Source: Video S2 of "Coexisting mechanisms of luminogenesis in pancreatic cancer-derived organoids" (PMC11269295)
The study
The authors grow branched organoids in collagen type I gels from primary mouse pancreatic ductal adenocarcinoma (PDAC) cells (Ptf1a-Cre/+; Kras-G12D/+). They film them live over days and ask how the branches, at first solid masses of cells, come to contain lumens (internal cavities).

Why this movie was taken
It is part of the basic description of how organoids look in transmitted light during the stage the authors call the lumen formation phase (given as day 10–13 of culture). It is a close-up of organoid branches. No drug treatment is mentioned for it. It is a single-panel, greyscale, drift-corrected bright-field movie with no fluorescent marker; brightness shows only how much light passes through the tissue. Frames are about 81 min apart (80 min 58 s); the printed clock (hh:mm:ss) runs from 00:00:00 to 24:17:24 over 19 frames. Scale bar 50 µm.

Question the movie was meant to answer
Does the appearance of the branches, at their edges and in their interior, change over this period, and if so how and where?

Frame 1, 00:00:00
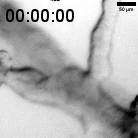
The tissue is a network of branches built by pancreatic cancer cells carrying mutant Kras, embedded in collagen I. In organoids like these, branches first invade and elongate as solid cords. The cells then become more epithelial: they adhere to one another, polarise with a basal side toward the matrix and an apical side inward, and open cavities between them (PMC9445099). In other epithelia, lumens open through fluid secretion driven by ion transport, membrane separation, cell rearrangement or death of central cells; this unlabelled view cannot tell these apart. The movie asks whether the branches' borders and cores change during this phase.

At the start, several branches, roughly 50–120 µm across, meet at a junction. A broad branch has a diffuse, mottled core and a soft border with the collagen, with no sharply bounded cavity, so its cells probably still fill much of its thickness, although overlying tissue or defocus could hide small lumens. The slender side branch already transmits more light between a strongly defined margin and a fainter one, meaning it is thinner or perhaps partly hollow. Branches within one organoid therefore need not be at the same stage. The very opaque tissue beyond the junction is probably thicker, or holds dense cells or debris.

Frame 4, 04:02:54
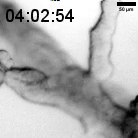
The cores are beginning to lose light while the branch layout stays fixed, so over these four hours the tissue is remodelling in place rather than elongating. The axis past the junction falls from about 52% to 46% of the light that passes cell-free gel, and the broad branch's core from 65% to 61%, whereas the strip just under that branch's surface stays near 63%. The loss is small, but its place suggests that central cells are becoming denser or more light-scattering.

The slender branch widens slightly, from about 50 to 54 µm, and its fainter margin resolves into a continuous, gently scalloped line. The lower margin of the lobe left of the junction also firms up. Cells at the matrix interface may be tightening their contacts, but separate borders sharpen together, so a focus shift could explain much of this.

Beside the junction, an arched border forms the upper side of a nearly closed oval about 60–75 µm long. Its interior is not clearly paler, so a fold or overlapping lobe fits as well as an early cavity. A pale spot about 20 µm wide is now distinguishable at its tip: a small cavity, a swollen cell or a gap between lobes could produce it.

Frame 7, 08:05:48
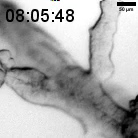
The cores are now darkening clearly as granules appear in them, suggesting that central cells are changing while the surface layer does not. Transmitted light falls from 46% to 40% of the gel value past the junction, from 53% to 45% in the lobe left of it and from 61% to 50% in the broad branch's core; the strip under the broad branch's surface stays near 61–64%. That contrast argues against a general loss of illumination. Crowding, condensing or dying cells are candidates, and brightness cannot choose between them.

The broad branch also shows order beneath its surface: a darker rim resolves from 06:44, and a line roughly parallel to it lies about 20–25 µm deeper. Cells between the two may form a peripheral layer, although an overlapping lobe or fold could also produce the line, and focus may contribute.

The oval beside the junction loses its lower outline as dark granules gather there, at the centre of the lobe. This weakens the suggestion of an early cavity and makes the oval look like the upper flank of a lobe with a darkening core.

The slender branch thickens to about 57 µm without lengthening visibly, consistent with remodelling rather than outgrowth.

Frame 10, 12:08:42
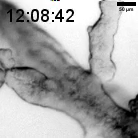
The dense cores keep building, so the interior of the branches is becoming more opaque than their flanks. The axis past the junction drops to about 32% of the gel's brightness and the broad branch's central patch to 43%, while the layer under its rim stays near 60%. Dark granules now run along much of the tissue past the junction, probably crowded or dying cells or debris collecting centrally.

The broad branch's rim thins to a crisp line near the junction, with a pale slit just beneath it, and the inner line stays in place about 20 µm deeper, supporting a stable peripheral layer. A second dark band becomes distinct by 12:08, about 30 µm deeper again. The strip between the two looks paler mainly because its surroundings darken; its own brightness stays near 61%, so nothing yet shows cells parting to form a cleft.

The pale spot beside the junction now has a rounded outline, yet it too dims slightly, which does not favour a cavity filling with clear fluid.

The slender branch reaches about 60 µm across and puts out a rounded bump at its bend, a nub at 09:26 and about 14 µm wide by 12:08. It is probably a single cell or bleb, too small to count as a new branch.

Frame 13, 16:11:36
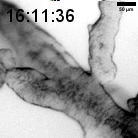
Opacity is now spreading quickly through the branch cores. The tissue that passes less than 30% of the gel's light doubles in these four hours, from about 6% to 11% of the branch area, and the broad branch's central patch falls from 43% to 29%. The layer between its rim and inner line holds its brightness, as expected if peripheral cells keep an even layer while central ones become denser or die.

The deeper band breaks up at 13:29 but is clear again from 14:50. By 16:11 it and the dense patch frame, with the arching inner line, a grey pocket about 30 µm wide. The pocket's own brightness dips slightly, from 61% to 59%, so it stands out because its borders darken; an opening, fluid-filled cavity should brighten instead.

Past the junction, fine striations run inward from the margin toward the dark, granular axial band, perhaps elongated cells aligned across the branch around a crowded core; sharper focus may help reveal them.

The slender branch joins the trend on a smaller scale: dark clumps collect along its middle while its fainter-margined flank stays pale, and it widens to about 62 µm. The bump at its bend persists at nearly the same size, with no outgrowth into a branch.

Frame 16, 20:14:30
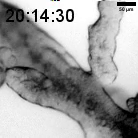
The core of the broad branch is sorting into a dense axis flanked by paler tissue. Its central patch darkens, the one beside it becomes compact, and by 20:14 a third is distinct farther from the junction, so the three form a broken chain leading toward the granular band beyond it. Cells passing under 30% of the gel's light now occupy about 22% of the branch area, twice the value four hours earlier. Dying or crowded cells and debris are probably concentrating centrally while peripheral cells form an even layer; refocusing could sharpen separate patches but would not remove this much light.

The pocket greys from 59% to 53% and reads as a strip between the arching inner line and the chain, which argues against a discrete cavity there.

Beside the junction, at the tip of the lobe's arched border, the pale spot about 20 µm wide stands out sharply by 18:53 because the tissue around it darkens faster. Its own centre dims slightly, so a clearing microlumen is unlikely; a surviving cell, vacuole or gap between lobes fits as well.

The slender branch widens to about 65 µm. Its bump persists until 18:53, then merges into an angular shoulder, again without outgrowth.

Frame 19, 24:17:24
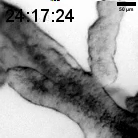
The broad branch now has a continuous dense axis in place of the broken chain. Its patches link by 22:56 and join the granular band past the junction, where transmitted light has fallen to about 16% of the gel value; a third of the branch area now passes less than 30%. The flank beneath the broad branch's rim still passes about 61%, while the lower flank past the junction also dims, so the darkening is strongest centrally but not confined to the core. No clear, closed cavity opens. The axis may be crowded central cells, or dying cells and debris where a lumen will form. In the same study's companion caspase-3 reporter movie, the authors report that darkening of branch cores accompanied cell death largely in place, which makes death a likely contributor here, though nothing in this view reports it.

The rim and the arching inner line sharpen abruptly at 22:56 while fine detail in the slender branch softens, suggesting a shifted focal plane; part of the last step in contrast may be optical. The pale spot beside the junction persists but keeps dimming, and the slender branch's shoulder flattens without outgrowth as the branch nears 67 µm.

Over the day, the branches keep their layout and thicken as their cores turn opaque.

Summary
These Kras-mutant cancer cells form collagen-embedded branches that, in the authors' system, begin solid and acquire lumens. Here the layout holds while the cores turn opaque. Past the junction, transmitted light falls steadily from about 52% of the cell-free gel value at 00:00 to 40% at 08:05, 31% at 16:11 and 16% at 24:17; the broad branch's core falls from 65% to 17%. The strip under that branch's rim stays near 60–65%, so this is not fading illumination. Tissue passing less than 30% grows from about 1% to 33% of the branch area, mostly after 12:08, and dark patches link into a continuous axis by 22:56.

The slender branch thickens from about 50 to 67 µm, and a bump at its bend appears and regresses without sprouting. No clear cavity opens. Crowded or dying central cells, debris or a debris-filled lumen could underlie the axis.

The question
Yes, appearance changes at edges and inside, but the two differ in reliability. The interior change is a progressive central darkening, seen past the junction, in the lobe beside it and in the broad branch, and weakly in the slender one. It begins by 04:02, so it does not wait for the edges to become defined, and blur alone would not remove so much light. The edge change is a sharpening, first along the slender branch and the lobe, later along the broad branch. Different structures come into and out of focus at different times, so much of this may be optical. The movie therefore supports a dense, dark core forming before any clear lumen. The authors describe darkening of branch cores accompanying in-place cell death in a companion caspase-3 movie; this view cannot show death itself.

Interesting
1. Darkening is strongest in the core and spares the layer beneath the broad branch's rim, as if only cells away from the matrix were affected. In mammary acini, lumen formation needs apoptotic clearance of inner cells (PMC3689819), and PDAC organoid cells have been seen dying after extrusion into existing lumens (PMC9445099). I am confident of the pattern, moderately of death as a cause. A caspase-3 reporter with a caspase inhibitor in this same view would test it.

2. The slender branch widens by about a third without sprouting, while dark clumps collect along its middle and its flank stays pale. Proliferation, flattening or fluid uptake could all widen it; lumen formation is known to increase branch width (PMC9445099). I am fairly sure of the widening, unsure of the cause. Volumetric imaging with EdU, or blocking CFTR-dependent secretion, would help.

3. The features that look most like cavities do not clear. The pocket in the broad branch and the 20 µm pale spot beside the junction both dim and stand out only because neighbouring tissue darkens faster. The slit under the broad branch's rim, visible from 08:05, stays equally bright and does not widen into a cavity. I am fairly sure they are not opening clear lumens, but not of their identity. Membrane, ZO-1 and laminin labels with confocal sectioning would distinguish small lumens, surviving cells and folds.

